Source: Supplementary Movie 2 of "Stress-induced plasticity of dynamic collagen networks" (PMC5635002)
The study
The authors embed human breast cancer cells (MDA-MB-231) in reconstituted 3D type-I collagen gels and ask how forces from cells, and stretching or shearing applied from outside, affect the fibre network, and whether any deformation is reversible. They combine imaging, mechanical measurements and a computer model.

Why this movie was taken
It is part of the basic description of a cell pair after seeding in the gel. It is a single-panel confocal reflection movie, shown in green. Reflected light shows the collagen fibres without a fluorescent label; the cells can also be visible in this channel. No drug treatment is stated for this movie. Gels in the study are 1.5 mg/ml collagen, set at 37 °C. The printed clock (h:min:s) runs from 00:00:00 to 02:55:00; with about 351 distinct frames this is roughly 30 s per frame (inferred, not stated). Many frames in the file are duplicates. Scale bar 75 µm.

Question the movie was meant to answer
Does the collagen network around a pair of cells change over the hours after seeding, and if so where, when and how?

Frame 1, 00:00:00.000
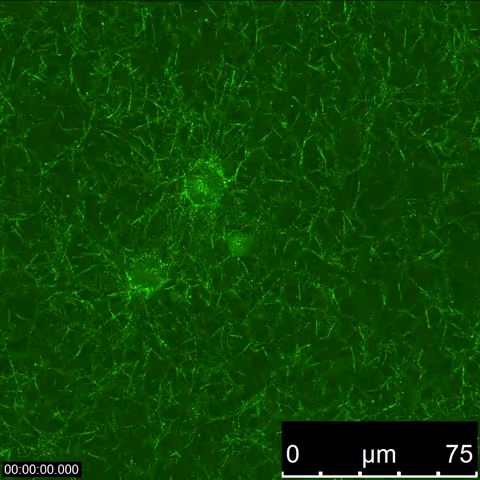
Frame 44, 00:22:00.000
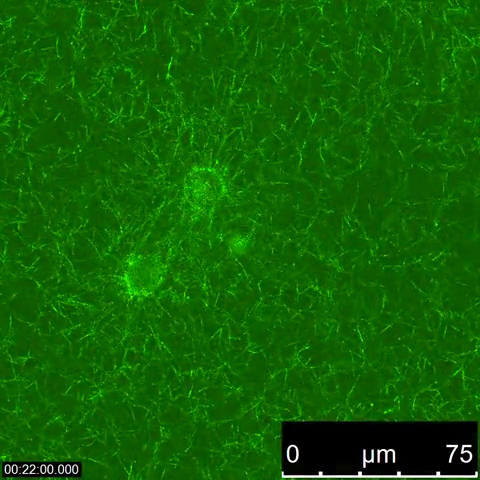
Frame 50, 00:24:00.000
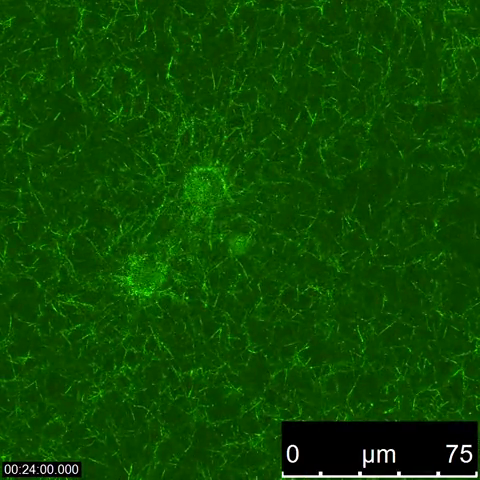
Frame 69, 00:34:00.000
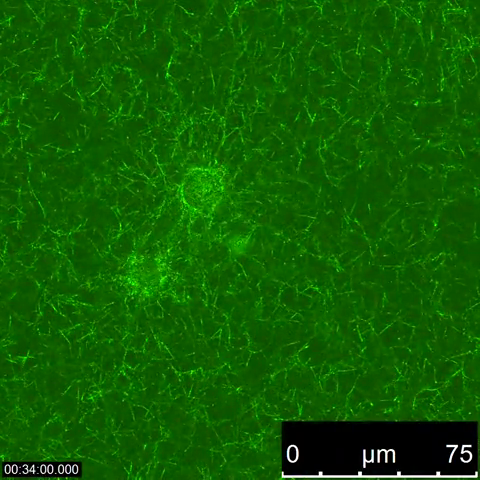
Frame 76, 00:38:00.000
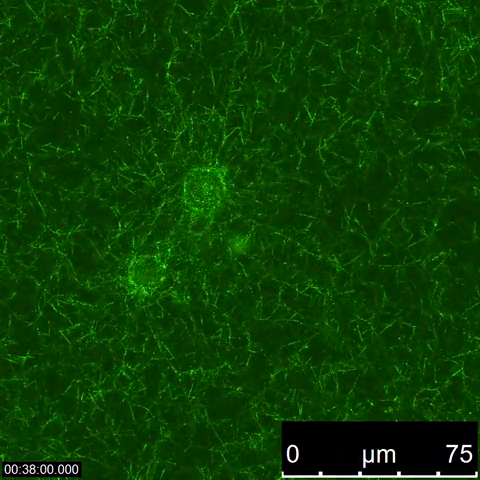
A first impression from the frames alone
An early wide contraction and the later local bundling are separate phases. Notes: tracked fibrils move inward about 0.9 µm in 16 min and then stop, whereas most of the gap signal is gained after 20 min, and much of it after 97 min. Seen: the clear change between early and late frames is beside and between the cells. Inference: once strands straighten and stiffen they may carry the pull between the cells, so later work is spent on the band with little far-field displacement. Alternatively traction falls and bonding or rearrangement of fibrils continues under constant load. Either would mean bulk displacement is a poor proxy for ongoing remodelling.

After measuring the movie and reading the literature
Gel pull-in stops early around cell pair
Around one pair of cancer cells the surrounding collagen is drawn in only during about the first 15 minutes, when most of the extra brightness between the cells also appears; a thin strand brightens there later, but in this single optical slice that is not clearly beyond chance or a change of focus.

Two rounded breast cancer cells, about 40 µm apart, sit in collagen for nearly three hours. The first reader proposed a wide early contraction followed by a separate phase of local bundling. This is one pair in one optical slice. The tests that would settle the second phase - z-stacks, true single cells, traction release, more pairs - cannot be run on these files.

The early part is seen clearly. Fibrils 25-35 µm from the nearer cell move inward about 0.9 µm in 15 minutes, with less movement further out. They recoil by about a third between 15 and 30 minutes and then stay within about 0.1-0.2 µm. Bright field of the same pair gives the same curve. Injected displacements were recovered, so a continuing in-plane pull would have been noticed. The recoil is nearly equal from 12 to 65 µm, which suggests the whole gel relaxing rather than a local loss of pull (inference).

The later part is weak. By brightness over background, the paper's own measure, 52-77% of the gap's gain comes in the first 20 minutes, alongside the contraction. Only fine fibre contrast gains mostly later, with 9-44% by 20 minutes. That late gain lies between the cells and not in six comparison boxes, but it only just exceeds random gel regions. A half-maximum width suggested that the band narrows; a threshold-free width shows no narrowing. The central line does stand out more by 85-97 minutes, which 11 of 500 random boxes match, but 29 of 500 match the change to the end. At the same time the lower cell turns from a dark-centred ring to a bright cap, so axial movement is a serious rival. The far gel shows no sudden plane jump, and the two signals are only weakly correlated.

The mechanism is untested. Axial alignment fell in this pair, against strands straightening under load, although the paper's pairs as a group gain alignment by one hour. A cell-free stretched gel forms its band at once with no growth during the hold.

What is firm is largely in print. Displacement levelling off within about an hour is reported for the same cells and collagen concentration. The source paper reports brightness and alignment of bundles reaching a plateau by about an hour and models fast sliding with slow merging. Density rising over hours in pairs but not single cells is known in fibrin. What is left is the side-by-side timing in one pair, a minor lead.

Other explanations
1. Axial motion or chance focus of a fibre makes the late strand (about 35%). For: between about 80 and 97 min the lower cell turns from a dark disc with bright rim into a bright cap (disc 3.1-3.7 to about 5; brightest radius 6 to 2 µm) and its bright-field texture changes, as the strand brightens; the gel loses correlation continuously over hours; random boxes change as much in 2-6% of cases. Against: far-gel 10-min correlation is steady at 0.93 over that time, and strand and lower-cell signals correlate weakly (0.2).

2. Strands straighten, stiffen and carry the pull (about 5-10%). Against: orientation along the cell-cell axis fell from 0.36-0.41 to about 0.19 after 60 min, tilted about 28°; the band did not narrow. No force measured.

3. Traction falls and fibres bond under load (about 10%, may overlap with the best explanation). For: 0.26 µm recoil at 15-30 min. Against: the recoil is nearly equal from 12 to 65 µm (0.21-0.28), more like whole-gel relaxation (inference); the stretcher band does not grow during the hold, though that is imposed extension at coarser scale with some needle creep by eye.

4. Early contraction is only stage or gel settling (less than 10%). For: 0.86 µm far-field drift in the first 20 min and fast early loss of correlation. Against: after drift removal the movement points at the cells and decays with distance.

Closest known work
Nearest: PMC6472805 (opened, passages), Malandrino 2019: MDA-MB-231 in 1.5 mg/ml collagen and other gels; displacement and remodelling over minutes, rate falls within an hour, displacement plateaus. Same as the early phase here. Differs: passages read treat matrix around the cell, not an intercellular band.

PMC5635002 (source, opened): bundle brightness and alignment plateau at about 1 h; fast/slow model. Differs: no displacement curve set against it.

PMC10400639 (opened, passages): fibrin; density at cell edges rises over hours in pairs, constant in single cells; bands in a few hours. Same as slow pair-specific gain. Differs: fibrin, no far-field displacement comparison found.

PMC2764386 (opened, passages): ocular fibroblasts; net fibre displacement greater in the first 2 h than at 6-8 h while force plateaus. Same idea, slower spreading cells.

PMC3382645 (opened, passages): smooth muscle cells; displacement continues about 8 h - opposite time course.

PMC11244807 (abstract opening only): model of narrow densified bands.

Left as new: only the side-by-side timing in one pair and the 15-30 min recoil, neither established as general.

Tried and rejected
- Band narrows 3-4 fold: my own earlier reading from half-maximum width; rejected by rms width and threshold changes.
- Most gap signal after 20 min: rejected for raw and scaled brightness (30 of 30 box-measures), kept for fibre contrast.
- Tracking too insensitive: rejected by injected displacements.
- General late gain on all sides: rejected for fibre contrast in 6 boxes; but core-minus-flank contrast also rose for a time in the U- box (0.07 to 0.57) and L- box (0.37 to 0.79) before falling back. These are sides of paired cells; no true single-cell control exists in the files.
- Increasing axial alignment: not found.
- Sudden plane jump at 80-97 min: not seen in far gel; slow axial change not excluded.
- Second half as a repeat: it is a replay.
- Saturation negligible; brightness flickers, so signals were scaled to far background.
- Needle tracking in Movie 4 failed during the hold.

